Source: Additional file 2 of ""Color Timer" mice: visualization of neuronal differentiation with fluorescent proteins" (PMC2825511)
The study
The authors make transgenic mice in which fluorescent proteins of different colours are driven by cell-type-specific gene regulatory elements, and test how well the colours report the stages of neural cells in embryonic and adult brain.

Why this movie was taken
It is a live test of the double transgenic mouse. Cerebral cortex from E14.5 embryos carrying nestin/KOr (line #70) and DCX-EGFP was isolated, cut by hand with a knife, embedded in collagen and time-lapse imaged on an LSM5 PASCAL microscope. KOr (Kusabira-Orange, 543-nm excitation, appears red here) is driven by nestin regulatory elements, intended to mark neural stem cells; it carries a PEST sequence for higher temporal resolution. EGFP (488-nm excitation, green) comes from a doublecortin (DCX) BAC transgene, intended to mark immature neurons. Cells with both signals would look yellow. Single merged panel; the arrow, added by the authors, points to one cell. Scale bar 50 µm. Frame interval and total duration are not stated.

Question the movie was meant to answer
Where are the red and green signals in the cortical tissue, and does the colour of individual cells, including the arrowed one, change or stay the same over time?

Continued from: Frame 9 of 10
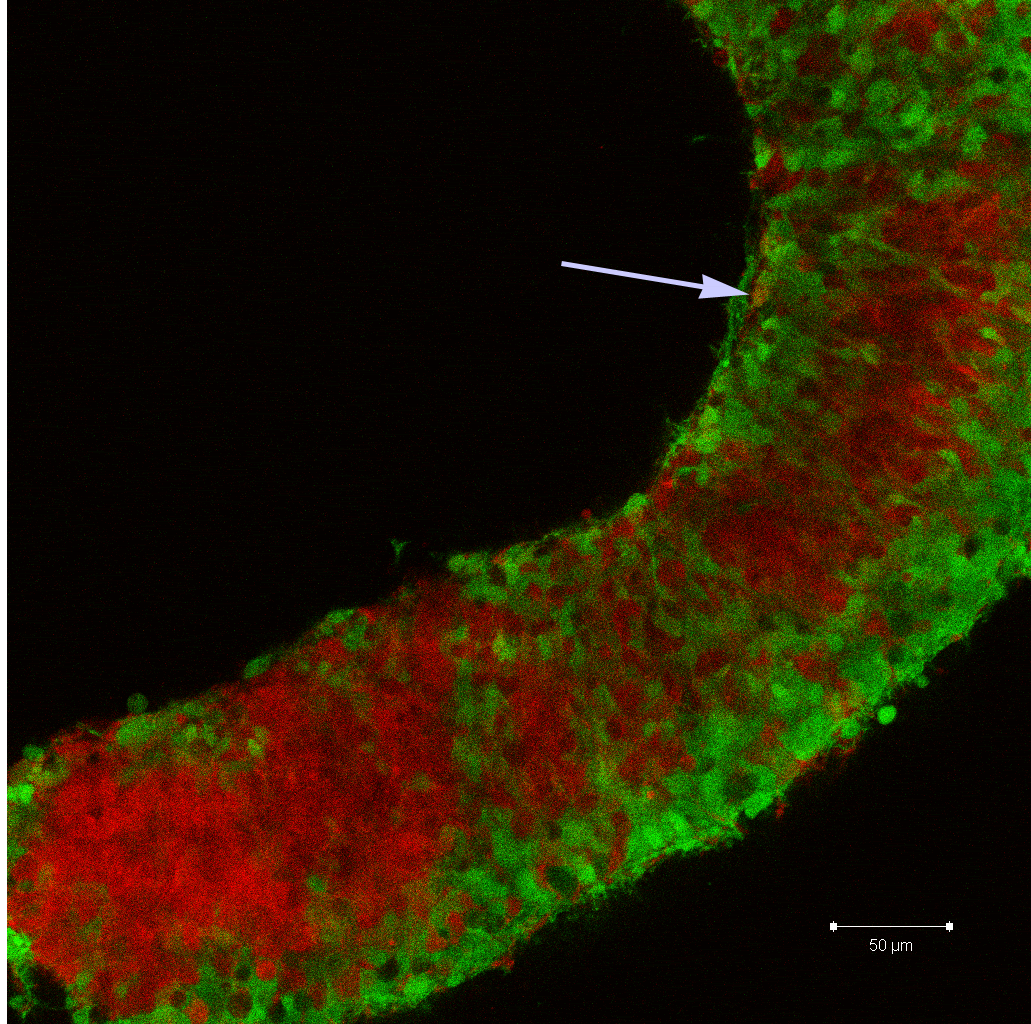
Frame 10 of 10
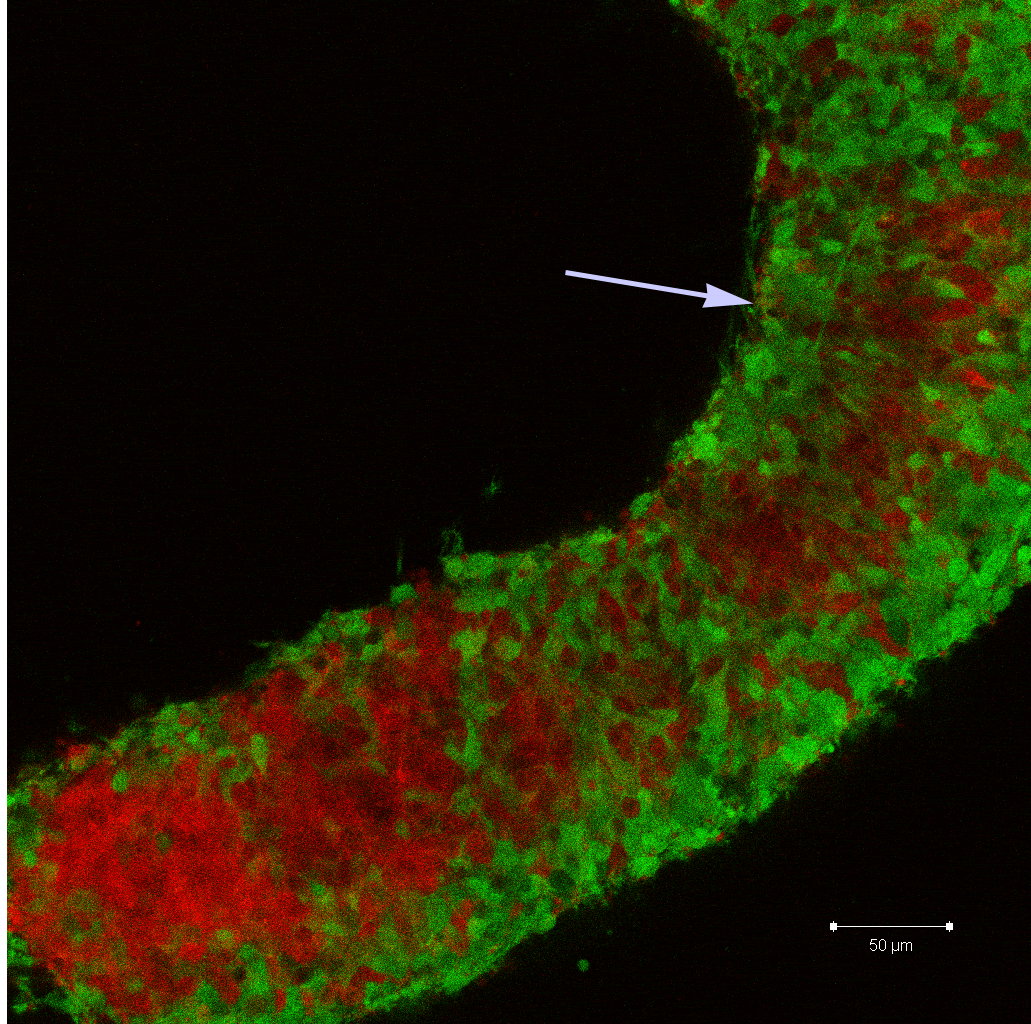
Neuron-lineage cells now make up more of the wall between the ventricular edge and the pial band than at any earlier time. DCX-EGFP cells fill more of the upper and middle wall, and the KOr core there is split into separate, often spindle-shaped cells. Focus has made similar mixing come and go, but EGFP exceeds even the earlier frames of similar appearance, so focus alone is unlikely to explain it; new DCX expression, reporter accumulation and migration could all contribute. The EGFP column nearer the cut end is at its brightest and still in place, favouring accumulation within cells already there. The core toward the cut end remains strongly KOr-positive.

The long, thin EGFP process in the upper wall that runs obliquely along the ventricular surface is in view again. It is now about 80 µm long and its end lies roughly 40 µm farther toward the cut end, so it has probably grown or moved, unless a second process has lined up with it. It could belong to a tangentially migrating interneuron, known from other work in the embryonic cortex (PMC1950908), or be a growing axon; its cell body cannot be identified. An elongated KOr cell reaches into the pial band, so KOr is not strictly confined to the core.

The arrowed site holds a small, poorly outlined mixed cell in which EGFP now exceeds KOr, with KOr at its weakest. That is the direction expected of a switch from stem-cell to neuronal reporter, but the cell beside it is EGFP-bright, KOr is not gone, and this is a single frame, so a completed switch is not shown.

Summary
The embryonic cortical wall makes neurons from radial glial stem cells, whose daughters leave the cell cycle and move toward the pia. Nestin-KOr should report the stem-cell state and DCX-EGFP the young neuron. The frame interval is unknown, so times are frame numbers; frames 1 and 2 are the same image.

In frame 1, KOr filled the inner and middle wall, while EGFP was strongest in a band on the convex, probably pial, side. EGFP then rose through the movie to nearly twice its starting mean level, and the area where it dominates grew from about 30% to 50% of the section. The rise was stepwise: from frame 4, frames alternate between two appearances, with shed bodies and long processes fading and returning in place, probably because focus alternates. Among like frames EGFP kept rising. A column of EGFP cells stayed put and brightened, favouring accumulation in place; migration could add to it. Spindle-shaped EGFP cells (frames 4–10) and thin KOr processes (frame 8) ran across the wall, as expected of neurons associated with radial glia, but the best-followed spindle cell did not advance. The wall thickened by roughly 15% from frame 5 onward. KOr toward the cut end grew about 50% brighter. No division or complete migration was followed.

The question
The movie answers this partly. Location is clear: KOr dominates the core and EGFP the outer band, with EGFP cells also along the presumed ventricular edge and intermingled through the wall (frames 1, 4, 10). Most cells carry mainly one reporter.

The arrowed cell changes colour. Its EGFP doubles between frames 1 and 3 and is nearly three times the starting level by frame 6, while KOr falls modestly. EGFP is about a quarter of KOr at first, roughly 0.65–1 times KOr in frames 3–9, and exceeds it in frame 10. This fits EGFP switching on before KOr is lost, as expected of a stem cell's progeny entering the neuronal lineage. In frame 10 the cell is poorly outlined and KOr remains, so a completed switch is not shown. Focus, neighbouring EGFP cells and the single plane limit certainty.

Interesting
1. EGFP cells line the presumed ventricular edge from frame 1, and EGFP processes extend over or beyond it from frame 3, lengthening by frames 6–7. They could be neurons displaced by cutting, neurons differentiating at the edge, or interneurons; in other work about a quarter of interneurons in the ventricular zone moved toward the ventricle (PMC1950908). The presence is clear and the identity uncertain. The authors' second explant, from another nestin-KOr line, also has EGFP cells on the concave edge, so this is not peculiar to one piece; staining for interneuron markers and comparing uncut cortex would test it.

2. KOr brightens toward the cut end while EGFP spreads elsewhere. Neurogenesis may lag there, injury may raise nestin activity, or the section may be oblique or thickening. In the second explant KOr is likewise kept in the curled free end while it falls in the flatter wall. The regional difference is clear and its cause is not; z-stacks, EdU labelling and cuts at other positions would separate these.

3. Rounded or elongated KOr cells lie just beneath or within the pial band (frames 6, 8, 10). They could be basal progenitors, young neurons retaining KOr, or vessel cells. Their position is fairly certain and their fate unknown; Sox2, Tbr2 and endothelial staining after three-dimensional tracking would distinguish them.

